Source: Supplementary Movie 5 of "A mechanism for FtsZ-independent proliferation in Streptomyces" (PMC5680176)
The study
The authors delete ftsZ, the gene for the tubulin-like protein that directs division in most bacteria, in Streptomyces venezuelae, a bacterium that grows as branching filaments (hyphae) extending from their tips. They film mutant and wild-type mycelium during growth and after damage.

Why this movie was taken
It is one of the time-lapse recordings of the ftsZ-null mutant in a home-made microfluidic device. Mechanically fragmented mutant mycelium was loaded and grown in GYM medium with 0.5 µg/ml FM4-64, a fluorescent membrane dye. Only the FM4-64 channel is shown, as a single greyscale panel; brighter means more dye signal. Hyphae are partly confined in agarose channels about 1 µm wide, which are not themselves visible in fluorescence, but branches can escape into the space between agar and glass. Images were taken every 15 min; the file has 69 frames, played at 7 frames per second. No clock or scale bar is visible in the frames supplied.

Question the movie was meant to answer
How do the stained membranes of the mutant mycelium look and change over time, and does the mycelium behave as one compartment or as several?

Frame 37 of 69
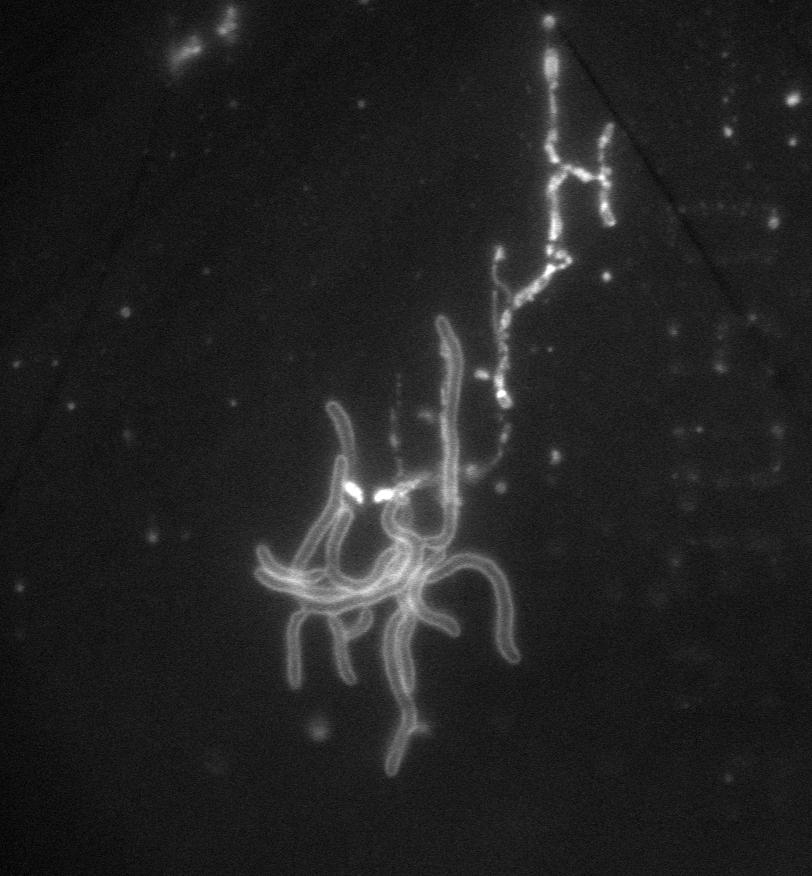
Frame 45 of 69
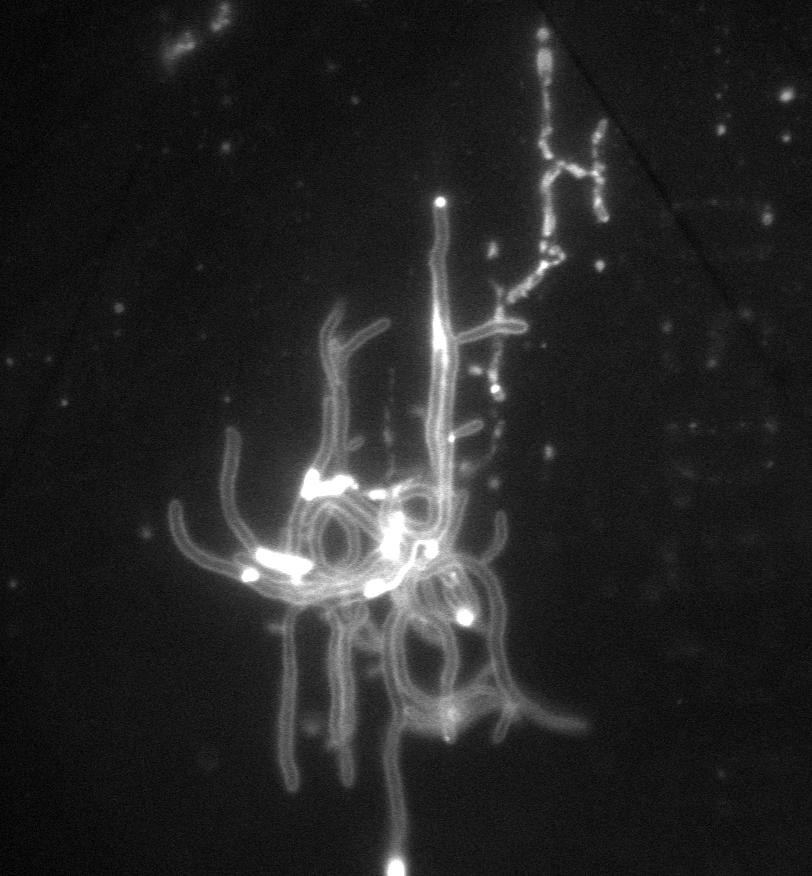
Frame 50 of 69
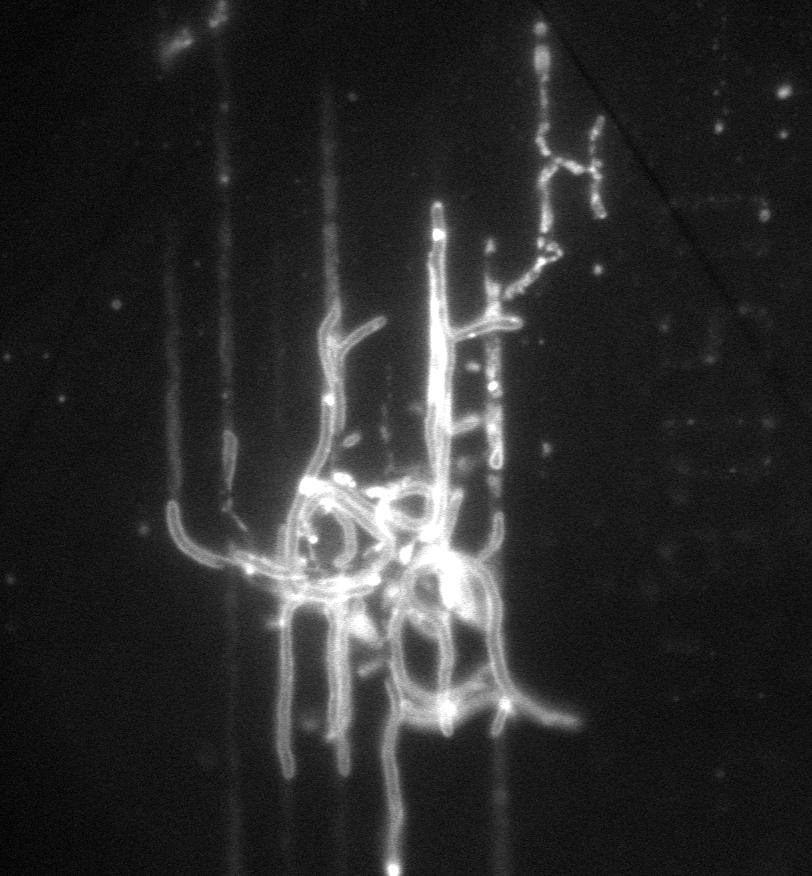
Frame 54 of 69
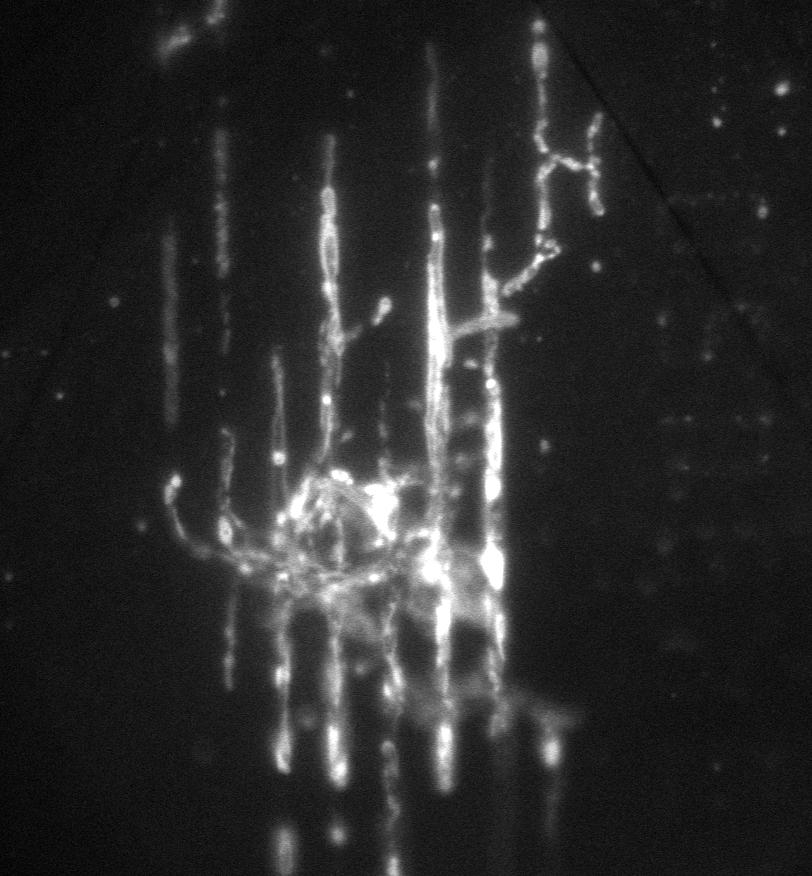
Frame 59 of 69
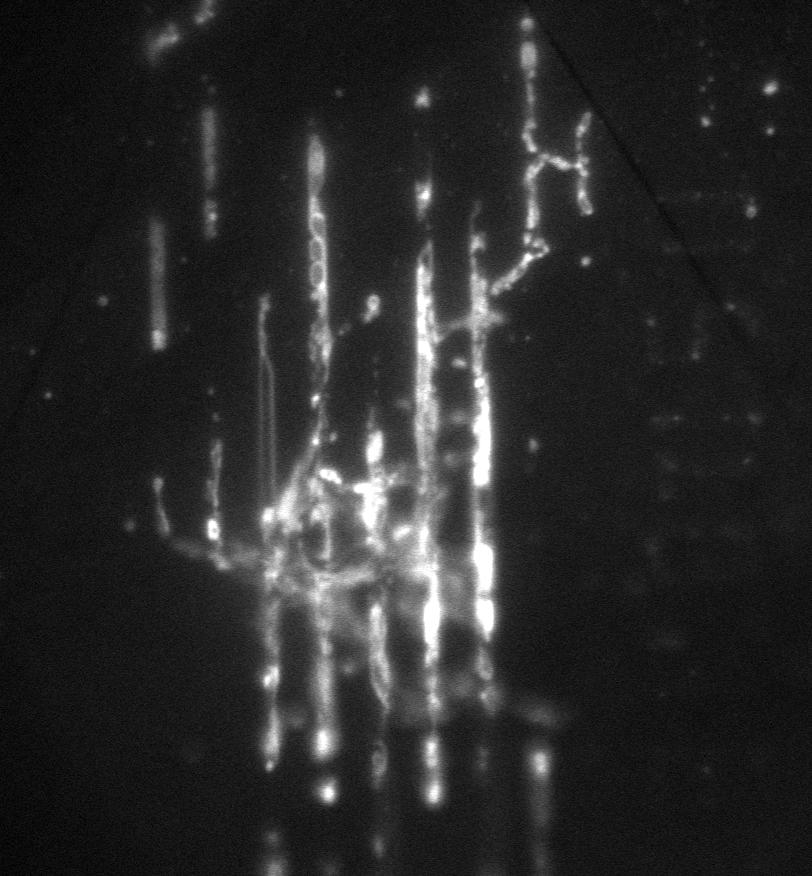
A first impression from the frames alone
Many separate tips seem to vent along channels about an hour after the arrest. Seen: the arrest and first flare are at frame 45, but faint straight streaks in several channels appear mainly at frames 49-51. Many begin at or just beyond former branch tips, point both up and down, and lengthen far faster than earlier tip growth. Established: tips carry the newest wall. Inference: a single puncture that dropped the pressure everywhere should leave little drive for other tips to burst an hour later. Delayed venting at many tips suggests a second process such as autolysis at young walls, incomplete pressure loss at first, or swelling of gel-like contents. Streaks pointing both ways argue against one-directional medium flow as the only cause. This complicates the simple one-leak account.

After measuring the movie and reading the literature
Dye leaks from dying bacterial threads in stages
In two filmed mutant colonies of a branching bacterium, dyed material began spreading along the surrounding grooves only 45 to 105 minutes after growth had stopped, and the colonies kept their dense look until still later.

The delayed streaks are real, but their cause cannot be settled from these films: nothing labels the wall or cytoplasm, and no treatment tests autolysis.

What is seen. The first mutant colony stops growing and flares with dye at frame 45. Streaks then switch on in 10 of 11 scored channel sites at frames 49 to 52, 60 to 105 minutes later, with 0 of 4 empty lanes positive. In a second colony growth stops at frame 51 and 5 of 6 sites switch on at 54, with 0 of 3 control lanes. The delay thus holds in 2 of 2 colonies, though shared stage drift suggests one run. The one wild-type lysis followed has its plume at once and no later long streak; one event cannot establish a strain difference.

The tip account is only partly right. Four streaks continue from tips, but at least two leave a hypha elsewhere, where it meets a groove. Dye in the second colony also fills embossed digits. Escape at contacts with open grooves describes this better than venting at tips. Streaks run both ways and free specks wander, which argues against medium flow.

Does the membrane fail before the contents go? Bright-field frames of the first colony match its fluorescence frames. I compared loss of dye pattern with loss of bright-field contrast, hypha by hypha. Pattern failed first in 7 of 13, last in 1, and 5 could not be scored. In several hyphae total dye rose instead of falling. So the smooth outline breaks up first in about half of them; bulk membrane loss is not shown. Passive beading and spreading of dye or lipid along wet grooves remains a serious alternative.

Was pressure kept at first? In the first colony three tips retract 7 to 13 pixels at frame 49 and little at arrest, which supports incomplete early loss; but dark area also falls at arrest. In the second colony shrinkage comes at arrest and streaks still wait 45 minutes. A late pressure burst is not generally needed.

The paper shows before and after and says lysis took under an hour; Supplementary Fig. 3b pictures similar material in channels. The passages read do not mention the wait. They do note lysozyme-treated colonies that stopped yet stayed phase dark. Membrane escape through wall holes is known in Bacillus subtilis, and graded permeability in dying Streptomyces. What is new is the measured wait in two colonies, a modest new case of staged lysis.

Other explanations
1. Autolysis of young tip walls as the main cause (about 15%). FOR: 4 streaks continue from tips; delay in 2 of 2 colonies. AGAINST: 2 streaks in colony 1 lie off tips; in colony 2 the long branch tip stays closed until about frame 60 while a streak runs through the groove under its base. Autolysis not limited to tips is untested.
2. Passive dye redistribution: dead membrane fragments into beads, and dye or lipid spreads along wet grooves without new wall holes (about 30%; overlaps the best reading). FOR: dye fills embossed digits too; dye totals often do not fall. AGAINST: sharp onset at many sites within 1-3 frames.
3. One outlet with connected grooves (5%). AGAINST: streaks are separate, with dark agarose between.
4. Medium flow (5%). AGAINST: streaks run both ways; free specks in channel x=230 wander.
5. Display, focus or glow artefact (under 3%). AGAINST: controls flat, second colony agrees.
6. Rapid new growth (under 2%). AGAINST: no dark hypha at the streaks.
7. A run-wide shock or light damage as the trigger of arrest (about 20%, not excluded): shared stage drift, arrests 90 min apart. It concerns the trigger only.

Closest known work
Nearest: PMC5680176 (opened), the source: same colonies, whole-colony lysis, and separately arrested phase-dark colonies. Left as new: the measured wait of 45-105 min and later fading in 2 colonies.
PMC5589764 (opened, passages): Bacillus subtilis prophage endolysin makes wall holes through which membrane escapes, leaving ghosts. Same: membrane escape with the wall persisting. Differs: single cells, known enzyme; holes are shown there and only inferred here.
PMC4990651 (opened, passages): Streptomyces coelicolor dying hyphae with graded permeability (YOPRO-1 before propidium iodide) and strong FM staining of electron-lucent parts. Same: staged death. Differs: fixed times, no outflow.
PMC8372035 (opened, passages): E. coli bulges in seconds and swells in minutes before drug lysis; far faster.
PMC4834629 and PMC11302927 (not opened, abstracts only): explosive lysis vesicles; Streptomyces prophage production.

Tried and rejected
Streaks faint but present at frame 45: not supported by channel time courses. Movies 4 and 5 out of step: rejected. My first reading that membrane drains out of the hyphae was narrowed to loss of the smooth outline, because dye totals often did not fall. My first wording that membrane goes before contents across the colony was narrowed to 7 of 13 hyphae. Wide-window tip tracking was noisy; narrow profiles failed for one colony 1 tip and for colony 2. Dark area also changes with focus and sideways swinging. The first kymograph failed and was redone. Literature searches found no direct match.

